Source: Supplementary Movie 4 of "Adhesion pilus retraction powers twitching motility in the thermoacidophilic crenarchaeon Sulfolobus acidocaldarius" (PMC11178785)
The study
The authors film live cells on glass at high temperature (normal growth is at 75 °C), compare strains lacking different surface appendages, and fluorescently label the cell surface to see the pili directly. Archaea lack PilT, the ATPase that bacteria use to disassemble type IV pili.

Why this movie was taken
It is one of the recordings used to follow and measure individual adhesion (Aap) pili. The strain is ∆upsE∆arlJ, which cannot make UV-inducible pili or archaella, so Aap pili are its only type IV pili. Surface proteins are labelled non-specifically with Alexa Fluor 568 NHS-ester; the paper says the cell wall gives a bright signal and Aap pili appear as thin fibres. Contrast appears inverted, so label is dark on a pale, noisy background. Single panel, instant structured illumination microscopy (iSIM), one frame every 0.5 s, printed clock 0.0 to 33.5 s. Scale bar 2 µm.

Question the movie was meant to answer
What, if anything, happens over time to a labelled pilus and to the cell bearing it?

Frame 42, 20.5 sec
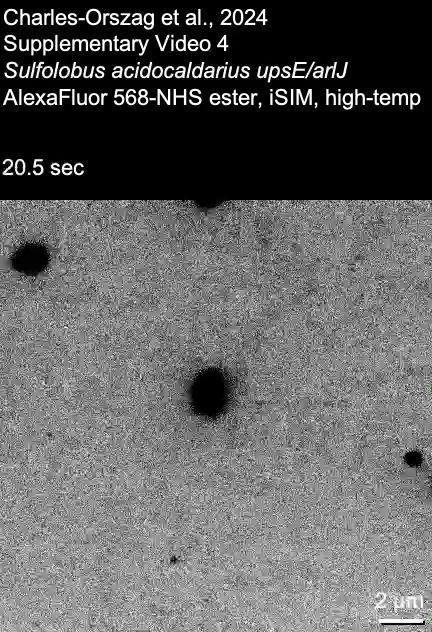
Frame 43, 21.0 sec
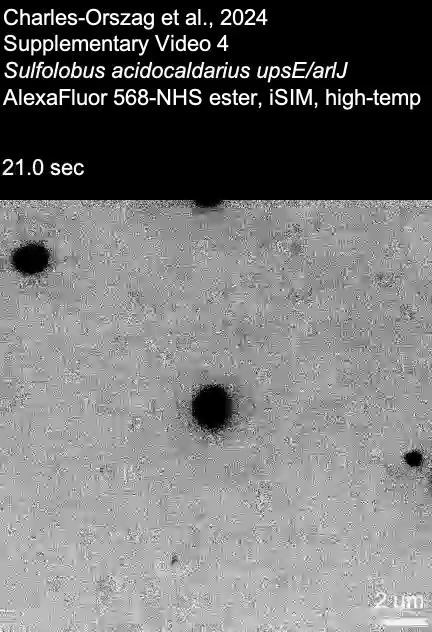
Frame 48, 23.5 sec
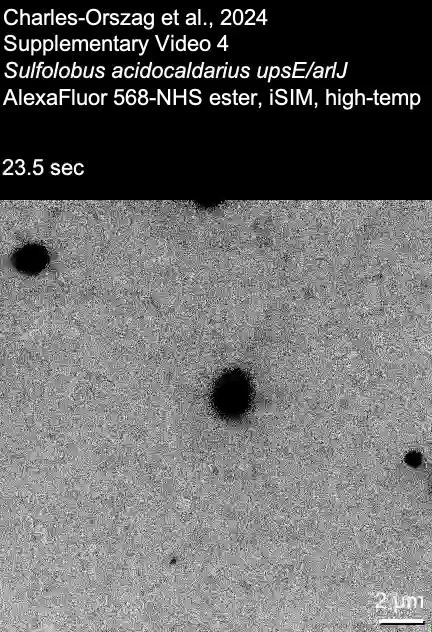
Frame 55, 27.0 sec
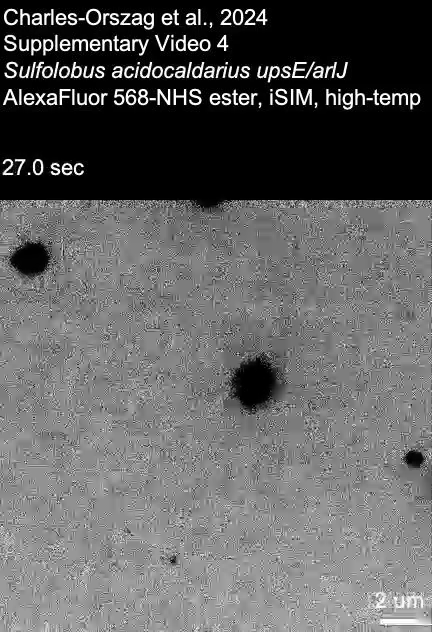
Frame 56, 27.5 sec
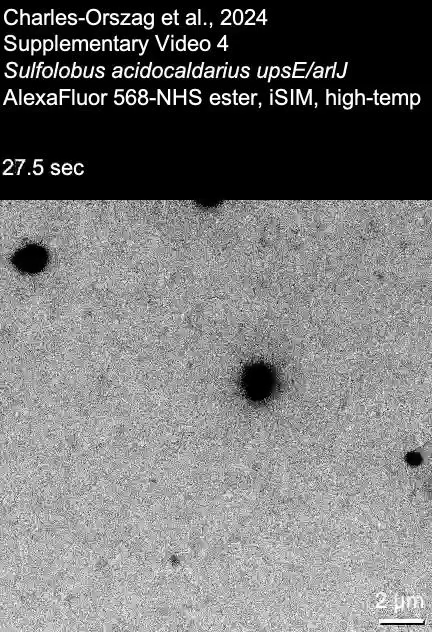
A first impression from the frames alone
A long sideways dwell late in the run that a freely pivoting tether does not easily explain. Frames: between about 25.5 and 26.5 s the cell shifts to one side of the fibre's line. It stays displaced there by about 0.5 to 0.9 µm until about 32.5 s while still advancing, then returns almost into line by 33.5 s. Inference: a micrometre-sized body on a taut tether of a few micrometres should relax sideways in well under a second in hot water, and its swings should narrow as the tether shortens. Lasting seconds and not narrowing, this displacement suggests a second attachment, a side contact or low tension. The notes treated the swings mainly as free pivoting.

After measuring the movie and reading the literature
Sideways dwell is real; second attachment not shown
In one cell in one movie, a cell reeling itself in along a thin fibre sits about one cell radius to one side for roughly seven seconds; a weakly loaded tether could wander like this, but what holds the cell there was not determined.

What is not settled comes first: what holds the cell aside was not determined, flow direction during the dwell could not be measured, and the fibre does not swing with the cell as a simple full-length pendulum would. Everything below concerns one dwell in one run.

The movie shows a roughly spherical archaeon drawn about 10 µm along a faint adhesion pilus at 0.30 µm/s. The dwell is real. Between 26.0 and 32.5 s the cell averages 0.86 µm to one side of the fibre's line, against 0.36 µm before, then returns to 0.16 µm. Tracking noise is 0.014 µm and other thresholds change nothing. Swings do not narrow with pilus length in this cell, though they do late in the one Movie 7 run. A same-side offset also filled the first seven seconds and ended in a jump.

The first reader argued that a taut, pivoting tether would relax in well under a second. That depends on load. A cell not stuck to glass loads its pilus only with fluid drag: by my estimate 0.002-0.01 pN in still water, or 0.05-0.3 pN in the 9 µm/s opposing flow shown by one passing cell. At 0.1-0.2 pN a full-length pivot relaxes over about 0.3-3 s and shows a shift this large in 11-73% of simulated runs; at 0.4 pN or more in under 1%. So the premise is not safe. Yet that model predicts larger steps than observed, and fibre aim contradicts its geometry before the dwell.

Sideways swings are paid for in forward position (r = 0.83, frames 44-68), which argues against slack; the fit fails to fix a length in earlier segments. During the dwell the cell moves 0.205 µm sideways per frame, against 0.066 µm for one cell held by several pili in Movie 2, so a firm second anchor is unlikely. A weak one is not: a null fitted to frames 19-52 makes the dwell unusual (P 0.001-0.05), one fitted to all frames does not (0.13-0.28). A turn in the current, or a pivot close to the cell, would also do.

The paper's Fig. 2 and Supplementary Fig. 2 show axial length and speed only. Slow positional wander of tethered bacteria is known. I found no report of a sideways dwell on a retracting archaeal pilus. Of the reader's three alternatives, low tension is my leading guess (about 40%); second attachment is possible but not shown.

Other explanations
(1) Turn in the convection current of roughly 10-20° (about 20%). For: one fast passer; paper mentions high convection flows. Against or untested: no tracer in the dwell, 0 passers after frame 14 with a clear track.
(2) Second, loose attachment moving the swing centre (about 20%). For: dwell unusual against frames 19-52; steps smaller than modelled; the earlier same-side offset ended in a jump. Against: no second fibre seen; the cell swings 0.205 µm per frame in the dwell, three times the 1 multi-pilus cell of Movie 2 (0.066 µm); speed unchanged.
(3) Pilus partly stuck to glass or rooted at the cell edge, so the pivot sits near and moves with the cell (about 15%). For: fibre hardly swings; offset about one cell radius; fitted pendulum 2.4 µm is shorter than most of the remaining length; the Movie 7 track roughly follows its fibre until the last frames. Against: the dwell fit is unresolved; the Movie 7 cell ends about 1.3 µm off its line (my estimate).
(4) Slack tether (about 3%): disfavoured by the arc coupling in frames 44-68.
(5) Tracking or compression artefact (<2%): reference noise 0.014 µm.

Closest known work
Nearest: PMC5491521 (passages opened): bacteria stuck to glass show confined Brownian motion about positions that shift, with autocorrelation fully lost only after 5-10 s, attributed to tethers detaching and re-attaching. Same kind of wander; differs in amplitude (<250 nm) and has no visible or retracting pilus. Left as new: only that one such dwell occurs during a visible archaeal pilus retraction.
PMC11178785 (opened, source): same movie; axial retraction and convection, no sideways analysis.
PMC8383144 (passages opened): S. acidocaldarius surface motility at 75 °C, convection mentioned as possible; no labelled pilus.
PMC5385500 (passages opened): few-pilus twitching model in which number and spread of pili set direction; omits viscous friction.
PMC6581867 (passages opened): Caulobacter pili move cells against flow; no sideways analysis in the passages read.
PMC6187709 and PMC11178815 (listed only, not opened): tethered particle motion; Aap pilus structure.

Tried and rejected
Drift, compression and threshold artefacts: rejected. Slack tether: disfavoured. Firm second anchor: disfavoured by comparison with 1 multi-pilus cell. Fibre aiming at the cell: contradicts a simple full-length pivot in frames 28-61, unresolved in the dwell. Flow tracers in the dwell: none, although the detector found the 4.5-6.5 s passer. Lag-1 autocorrelation near zero inside the dwell is not relied on: 14 detrended points bias it low. The dwell window was chosen after seeing it, and P depends on which frames set the null. Tension values assume radius 0.8 µm, water at 75 °C and wall factor 3-6. Not run: simulation of a short moving pivot; tracking in original uncompressed data.

